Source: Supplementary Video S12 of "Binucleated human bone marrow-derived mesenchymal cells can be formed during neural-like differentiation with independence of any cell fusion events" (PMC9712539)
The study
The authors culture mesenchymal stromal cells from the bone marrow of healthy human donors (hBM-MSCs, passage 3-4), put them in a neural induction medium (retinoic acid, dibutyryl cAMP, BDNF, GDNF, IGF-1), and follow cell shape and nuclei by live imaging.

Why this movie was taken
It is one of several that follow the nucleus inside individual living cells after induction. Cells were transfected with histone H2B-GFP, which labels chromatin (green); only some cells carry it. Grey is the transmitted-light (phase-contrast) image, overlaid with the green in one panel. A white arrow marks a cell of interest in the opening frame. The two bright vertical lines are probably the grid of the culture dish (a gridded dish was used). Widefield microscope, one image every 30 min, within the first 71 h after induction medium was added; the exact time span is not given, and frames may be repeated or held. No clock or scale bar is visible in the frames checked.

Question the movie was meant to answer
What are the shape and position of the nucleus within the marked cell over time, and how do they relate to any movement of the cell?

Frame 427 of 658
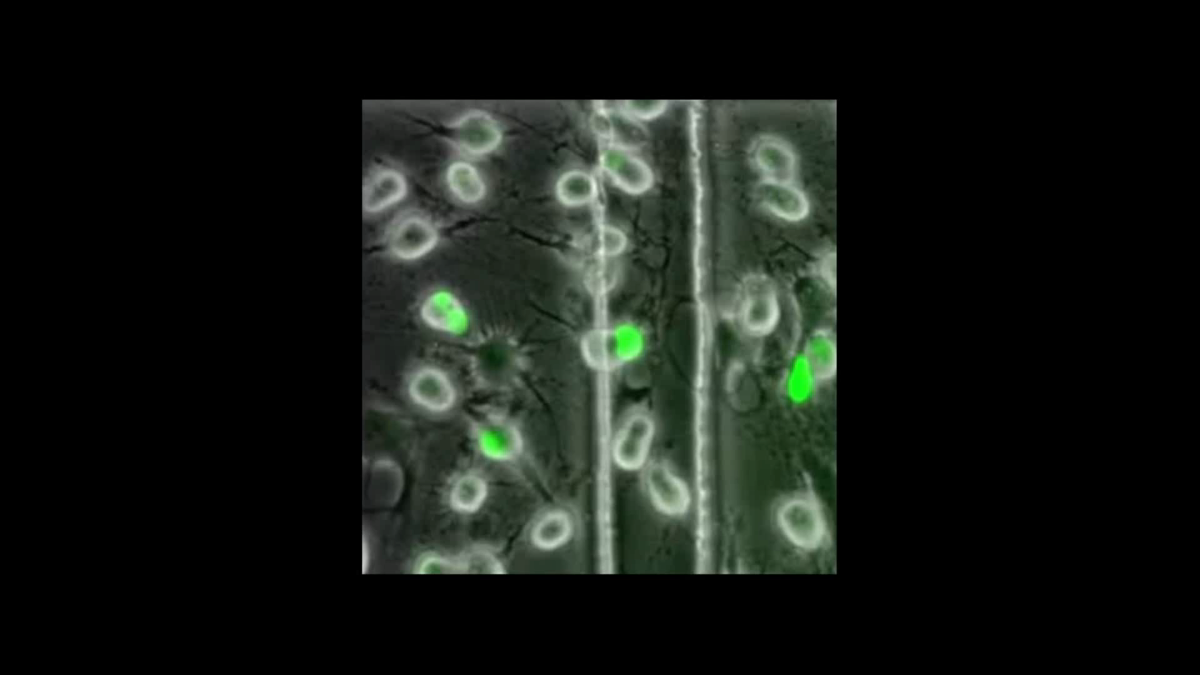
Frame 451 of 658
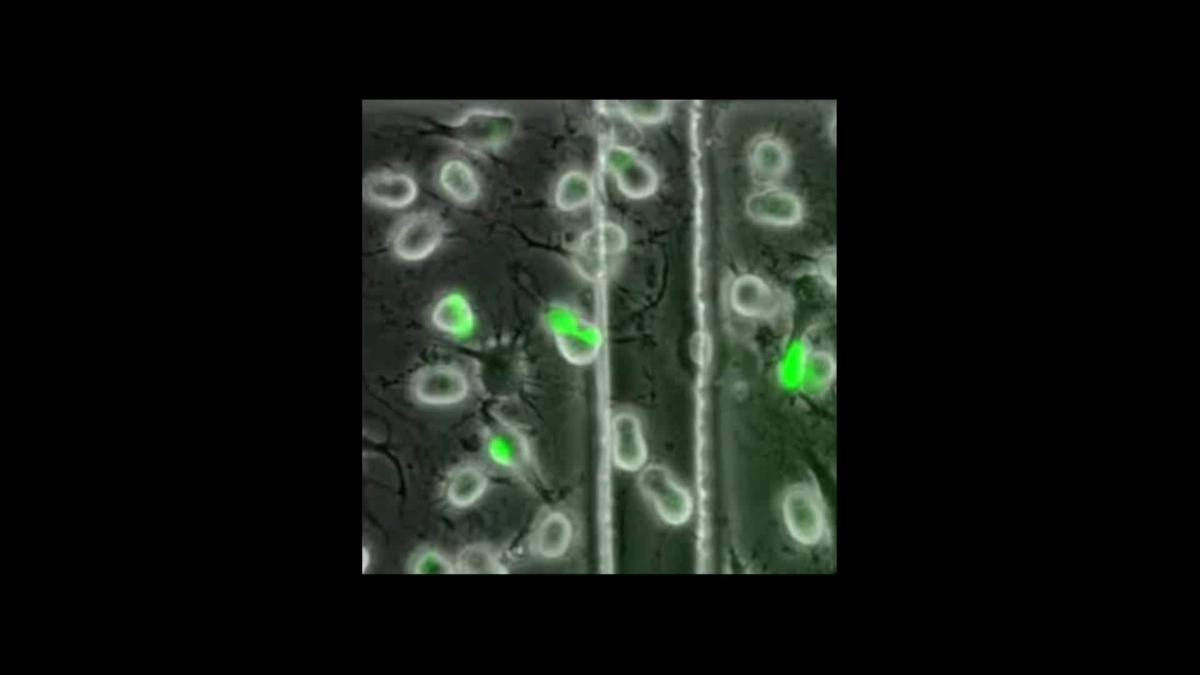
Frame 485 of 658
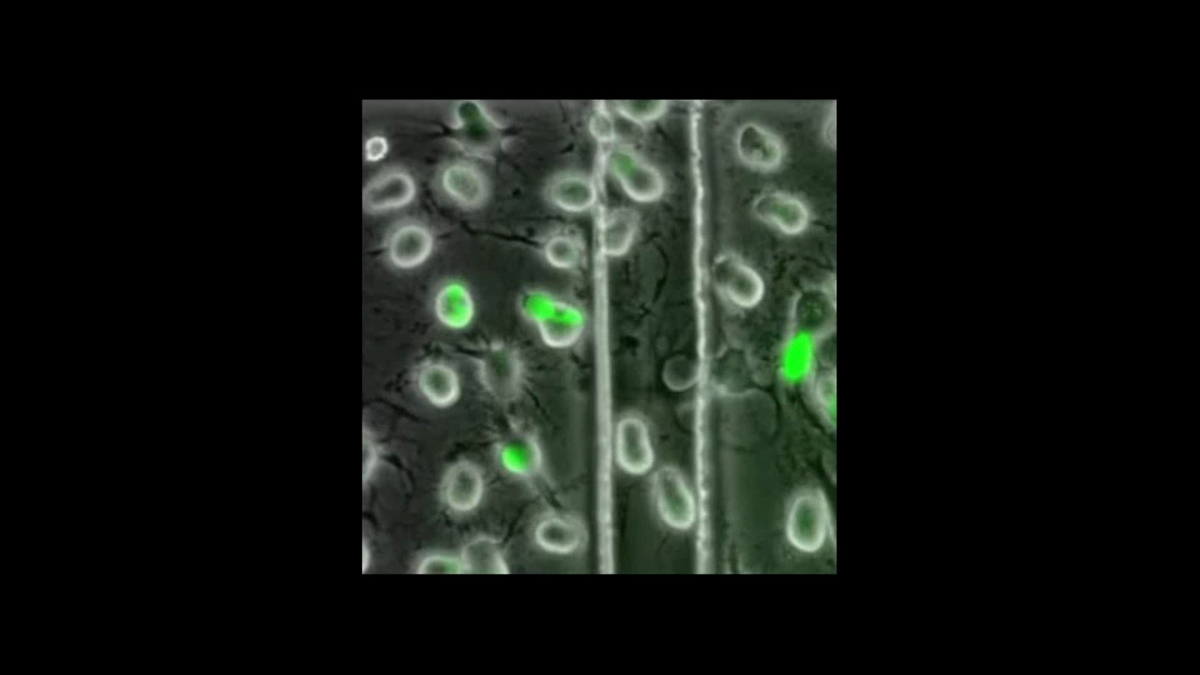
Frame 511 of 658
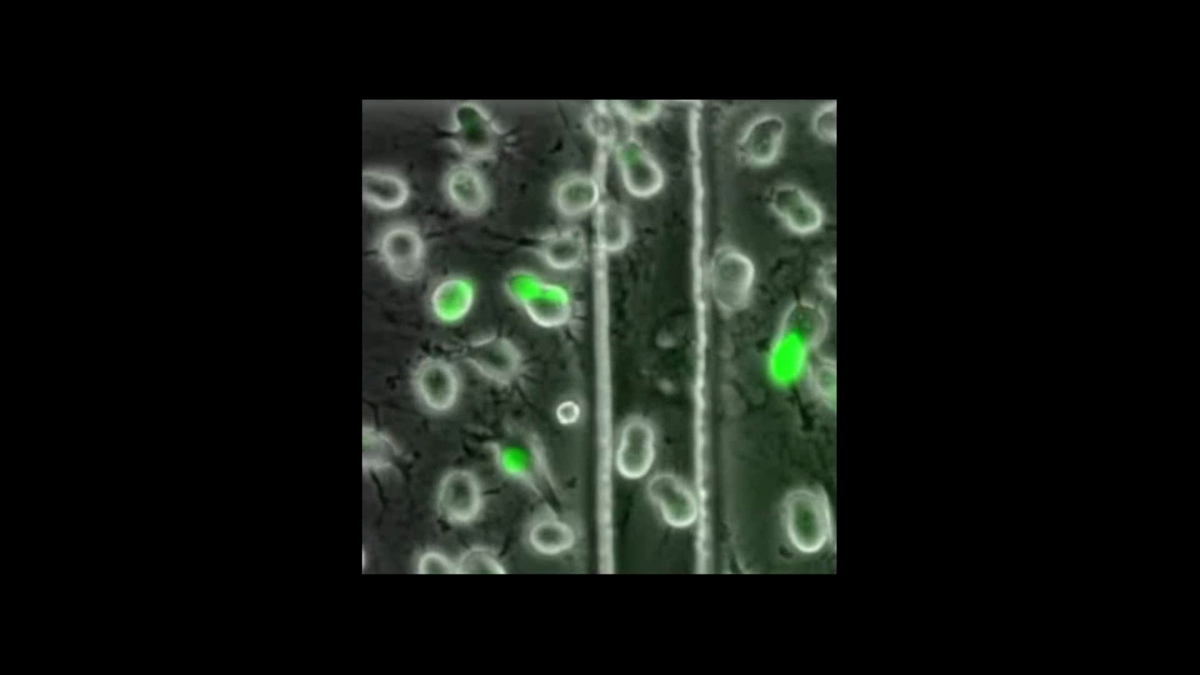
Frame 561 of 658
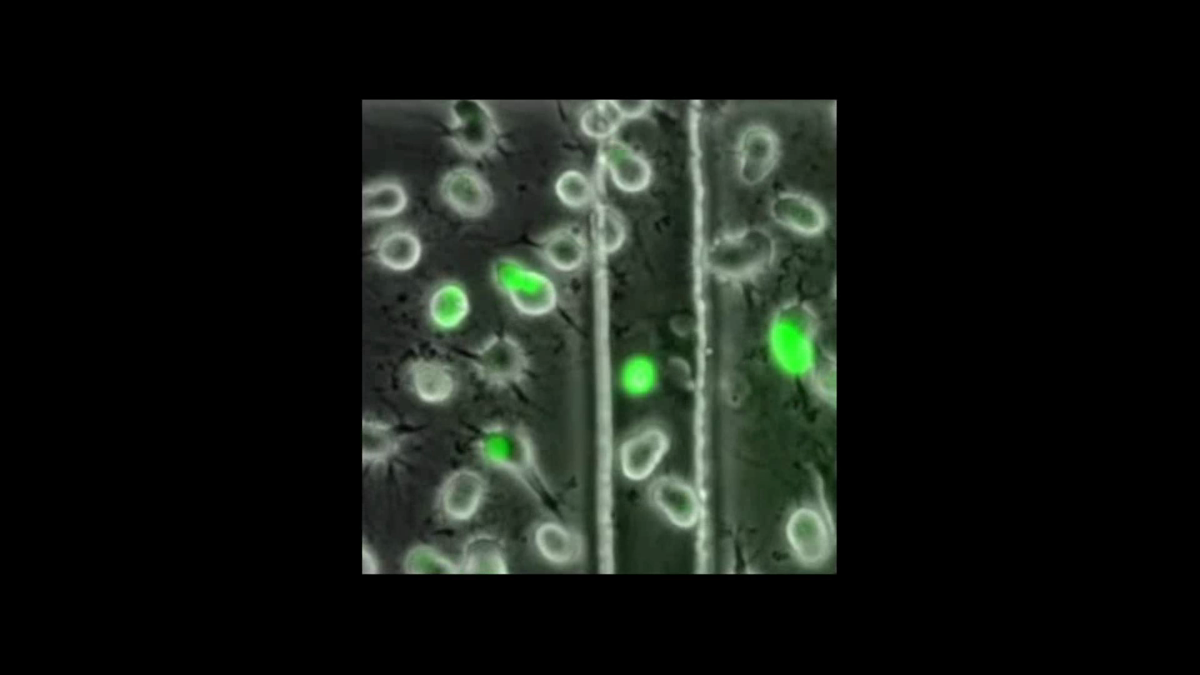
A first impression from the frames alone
The marked nucleus moves to a new side of the rounded cell before the cell starts to crawl toward that side. Seen: at 412-430 the nucleus caps one side of the haloed body and the cell hardly travels. By 449 it lies along a different side as a two-lobed bar. From 451 on the body crawls toward that new side for many imaging steps. Inference: nuclear relocation may come before, and predict, the direction of migration, rather than the nucleus being passively carried. In many crawling mesenchymal cells the nucleus sits behind the centre, so a nucleus-first order would be unusual for this cell type. This is one cell, and the swap falls within about one 30 min interval. The same cue could turn both nucleus and cortex, or the whole cell may have rolled.

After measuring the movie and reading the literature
Nucleus switches sides just before cell crawls
In one rounded human stromal cell the nucleus swapped sides about half an hour before the cell moved that way, but across the measured cells the side of the nucleus did not reliably forecast where the cell would go next.

The claim that matters most, that nuclear position predicts where the cell goes, came out against in the tests that could be run; tests of cause (membrane and centrosome labels, uncoupling the nucleus) could not be run.

After neural induction these stromal cells round up and their nuclei sit against one side or wander. The reader saw the marked nucleus change sides just before the cell moved that way.

That order is real, in 1 event of 1 cell. The file holds 79 true images, about 30 min apart. For five images the nucleus capped the east side while the cell moved 7 px net. In the next image it was a two-lobed bar, its centroid 32 px further left, its area unchanged; the non-nuclear body had shifted only about 11 px, down-left. One image later the body jumped about 30 px up-left. Net travel was 83 px at 137 deg, in bursts. Whole-cell centroids blur this order, because they already moved 18 px with the nucleus.

The rule does not follow. The same cell held its nucleus east for over two hours and did not go east. Over steps above 10 px, the nucleus lay on the coming side one image earlier in about 24 of 41, but 10 of these come from one persistent cell (S10, 10 of 10); without it the count is about 14 of 31. In S11 it was 10 of 23, and in the marked cell 3 of 6. In S8, 34 swings gave no later displacement toward the new side (-0.11 +/- 0.54 px). S11, S8 and S7 cell 1 related more to past than to future movement; S10 slightly the other way. One S11 episode does look like the marked cell.

A thin dark line pointed up-left in 7 of 7 images before the swap, at 140-150 deg, close to the later path. I first thought it guided the cell. Tested on other steps, it ranked high in 13 of 23 for S11 but 3 of 10 for S10 and 2 of 6 for the marked cell. It remains a coincidence or a local cue; attachment and force are untested. Rolling of the whole cell is also open, though the nucleus changed shape.

The source paper reports nuclei at the front in this very cell, and Fig 8a prints the three steps, without stating the order. Figs 5 and 6 show nuclei changing side with little travel. What is left as new is one unstated half-hour lead.

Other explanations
1. A pre-existing thin process set the direction for both nucleus and body (about 15%, lowered). For: the line lay at 140-150 deg in 7 of 7 images (45-51) while the nucleus was on the far side for the last four of these, and later travel was 137 deg. Against: tested as a rule, a process along the coming step ranked in the top quarter of directions in 18 of 41 large steps (about 10 expected by chance), but this comes from S11 (13 of 23, with a neighbour cell and parallel fibres nearby); S10 3 of 10, S7 cell 2 0 of 2, marked cell 2 of 6. At image 52, just before the swap, it was not the strongest ridge. Attachment to this cell and force were not shown.

2. Nucleus first and instructive (about 10%). For: the lead in 1 event; S11 images 35-42; S10. Against: more than two hours on the east side gave no eastward travel; tests a-c above.

3. Whole cell rolled or pivoted (about 18%). For: one interval, no membrane marker, body also changed shape. Against: cap became a bilobed bar, which rigid rolling does not give. The group's 2024 paper argues against rotation in non-migrating cells, but not for this one.

4. Imaging artefact (under 2%): drift, nuclear area and figure panels exclude it.

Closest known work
PMC9712539 (source; opened) is nearest: same cell, nucleus in front; left over is only the unstated order, one event.

PMC10848534 (same group, 2024; passages opened): in non-migrating cells nuclei change position while projections stay, said not to be due to rotation or attempted migration. Same cells; no lead-lag with travel in the passages read.

PMC9179490 (Dictyostelium; passages opened): nucleus toward the expanding front, centrosome behind; cites fast leukocytes using a forward nucleus as a gauge. Same front position; in turns the nucleus stays relatively unchanged while the centrosome moves, unlike here.

Abstract only, not opened: PMC9120458 (nucleus moved away from the leading edge), PMC7463699 (nucleus at the rear in spreading fibroblasts), PMC9982589 (actin couples protrusive tips to the nucleus on fibres). Renkawitz 2019 was seen only in a reference list.

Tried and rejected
First segmentation merged neighbours; redone with stronger opening and an area filter. Same-step correlation was set aside because shared centroid error favours 'nucleus leads'; lags with a gap image were used. S11 green saturates, so nuclear side was rechecked without a threshold: 10, 11 and 13 of 23 steps aligned before, at and after, no lead. My earlier leading explanation, guidance by the process, was tested on 41 steps and mostly not borne out, so it was lowered from about 60% to 15%. The line fit failed at images 52-53 on the grid line. Main left cell and S8 had no step over 10 px and S7 cell 1 none that passed the filter, so they cannot test large steps. The method does detect strong alignment in S10.

